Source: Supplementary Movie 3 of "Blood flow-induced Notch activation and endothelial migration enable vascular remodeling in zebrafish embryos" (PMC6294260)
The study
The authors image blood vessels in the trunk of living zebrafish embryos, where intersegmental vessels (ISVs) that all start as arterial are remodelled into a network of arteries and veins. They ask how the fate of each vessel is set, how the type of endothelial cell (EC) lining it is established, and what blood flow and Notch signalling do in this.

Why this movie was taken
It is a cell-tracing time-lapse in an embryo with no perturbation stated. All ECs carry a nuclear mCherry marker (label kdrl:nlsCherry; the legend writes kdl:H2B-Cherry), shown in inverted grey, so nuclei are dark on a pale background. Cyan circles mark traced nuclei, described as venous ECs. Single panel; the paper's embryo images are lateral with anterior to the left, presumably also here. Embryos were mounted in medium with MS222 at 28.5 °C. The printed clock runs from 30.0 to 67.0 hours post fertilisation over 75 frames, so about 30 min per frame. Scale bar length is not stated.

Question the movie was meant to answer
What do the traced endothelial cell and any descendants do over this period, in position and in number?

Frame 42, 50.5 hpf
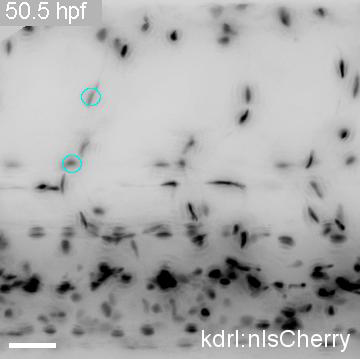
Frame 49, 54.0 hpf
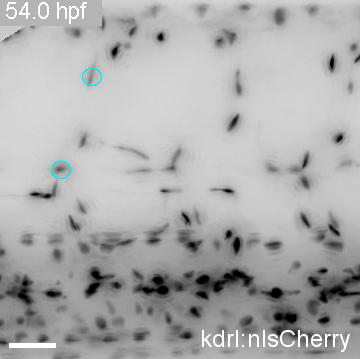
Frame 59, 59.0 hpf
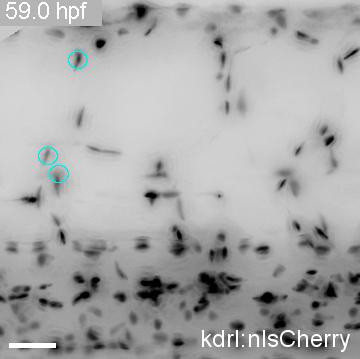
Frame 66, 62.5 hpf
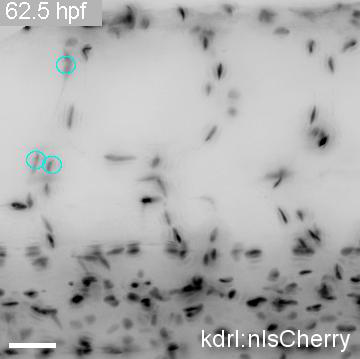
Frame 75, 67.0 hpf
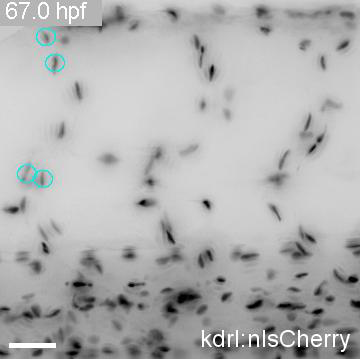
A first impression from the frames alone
Resident nuclei in two neighbouring ISVs turn ventral at about the same time, one of them against the climbing venous clone. Seen: from about 60.5-61 hpf the dark resident of the target ISV, which had climbed or held near the dorsal vessel, slides ventrally and ends below both upper clone cells. The leading clone cell climbs over the same hours. In the next ISV the lowest nucleus of the dorsal group also slides ventrally into a long-empty stretch. Known: endothelial cells often polarise and migrate against flow, so cells sharing one vessel and one flow would be expected to agree on direction. Inference: either arterial and venous cells in one ISV read flow differently, a shared change (flow, a Notch-dependent state) reverses residents across segments, or the descending nucleus lies in the opposite-side ISV.

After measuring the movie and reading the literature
Late downward slides, probably in a separate vessel
Late in one movie two unmarked vessel-lining nuclei do slide downwards, but the one said to move against the marked climbing cells probably lies in a separate parallel vessel, and the two slides start about three hours apart.

What cannot be tested comes first: there is no z-stack, vessel marker or flow record, so side, artery or vein identity and cause stay open. Everything here is one embryo and two sliding nuclei.

The first reader saw nuclei turn ventral late in the movie, one of them against the climbing venous clone. Both slides are there (2 of 2). The dark nucleus beside the target vessel descends about 40 px between 62.5 and 67 hpf; the lowest nucleus in the next segment descends about 40 px between 59.5 and 67 hpf. Drift over the later slide is under 2 px, and other nuclei of the next segment move much less.

The proposed conflict inside one vessel is not supported. A second thin strand runs 23-28 px behind the clone in 8 of 17 frames searched, including all six from 34 to 39, with scores well above blank tissue (see also). Late on, the two nuclei pass side by side about 22 px apart. Vessels in the paper's membrane movies are typically about 0.17 of the vessel spacing wide, near 19 px here. Two overlaid tubes, left and right, is the likeliest reading, at 0.8. Against it: nine of 17 frames gave no such separation, the closest approach is about 18 px, the widest bulge in another movie equals about 30 px here, and the nucleus's identity is not secure at 60-61 hpf, so the earlier strand may not belong to it.

The slides are not simultaneous: the onsets differ by about 3-3.5 h. Both follow an increase or parting of nuclei (2 of 2): two dark nuclei become about four in the next segment, and the dark blob halves in signal. One of two daughters of the leading clone cell also drops before climbing. Post-division spacing is plausible, not shown.

If the parallel vessel were arterial, ventral movement would be against flow, which fits Geudens 2019 and the upstream polarity plotted here, and would sit badly with the source's statement that arterial cells do not migrate. But the same group climbed earlier, as in a vein, so this is only a possibility.

The paper shows this movie only in Supplementary Fig. 2b, for division of the venous clone, with these nuclei unmarked. No other opened movie covers the period with nuclei. Movement is seen; the two-vessel reading is likely; cause and vessel identity are untested. Low interest.

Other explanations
(a) Against-flow migration in an arterial opposite-side ISV, 0.3, not exclusive of spacing. FOR: Geudens 2019, 60% ventral polarity and slight ventral displacement in aISVs; upstream polarity in aISVs here (about 79% in Fig. 3b; about 63% untreated in Fig. 6h). AGAINST: the same resident group climbed from about y 85-90 to 46 between frames 28 and 61, which is vein-like; vessel identity unknown.
(b) Same vessel, arterial and venous cells reading flow differently, 0.08. FOR: 9 of 17 frames lack a clear second strand at 23-28 px, an ISV can bulge to an equivalent 30 px, and the closest approach is 18 px. AGAINST: separate strands in 6 of 6 frames 34-39; arterial cells in venous ISVs climb in the source stills.
(c) Shared flow or Notch reversal, 0.07. FOR: at least four nuclei go ventral, and the dark and mid nuclei turn at about frame 67. AGAINST: onsets 3-3.5 h apart; other nuclei nearly still.
(d) Drift or trunk rotation, 0.03. AGAINST: under 2 px over frames 66-75, unequal movement within a segment. Opposite-side rotation is not fully excluded, but the nuclei of the next segment did not move together.
(e) Wrong identity link at frames 61-63, 0.4; affects the earlier history and the strand argument, not the slide at 63-67 hpf.

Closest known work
Nearest: PMC6737902 (Geudens 2019, passages opened). Same: ISV nuclei tracked; future-vein cells go dorsal, future-artery cells stay or go slightly ventral; 60% (105/175) of aISV cells ventrally polarised; opposite-side ISV identity only weakly predictable. Differs: 32-54 hpf and vessel identity known. Left as new: only the later time and size of two slides in one embryo, vessel identity unknown. PMC4895482 (Kwon 2016, passages opened): ISV ECs polarise under flow by 48-72 hpf; no displacement of this kind in the passages read. PMC6294260 (source, opened): arterial and venous cells climb in veins, none migrate in arteries. PMC4610218 (search result only, not opened): endothelial division in trunk sprouts.

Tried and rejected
Drift tested by regional registration and by neighbouring nuclei: not the cause. Line search for a second strand: clear in 8 of 17 frames, not in 9. Vessel width in two membrane movies as a scale: typical width is below the separation, the widest bulge is above it. Some rows were few (1 row in other10 frames 60 and 80). The micrometre scale was not used, because the bar length in the movie is not stated. The automatic tracker gave positions slightly off for the dark nucleus, so a hand-placed box was used. Circle extraction gave arc fragments, so clone positions were read by eye. The minimum projection was too smeared.

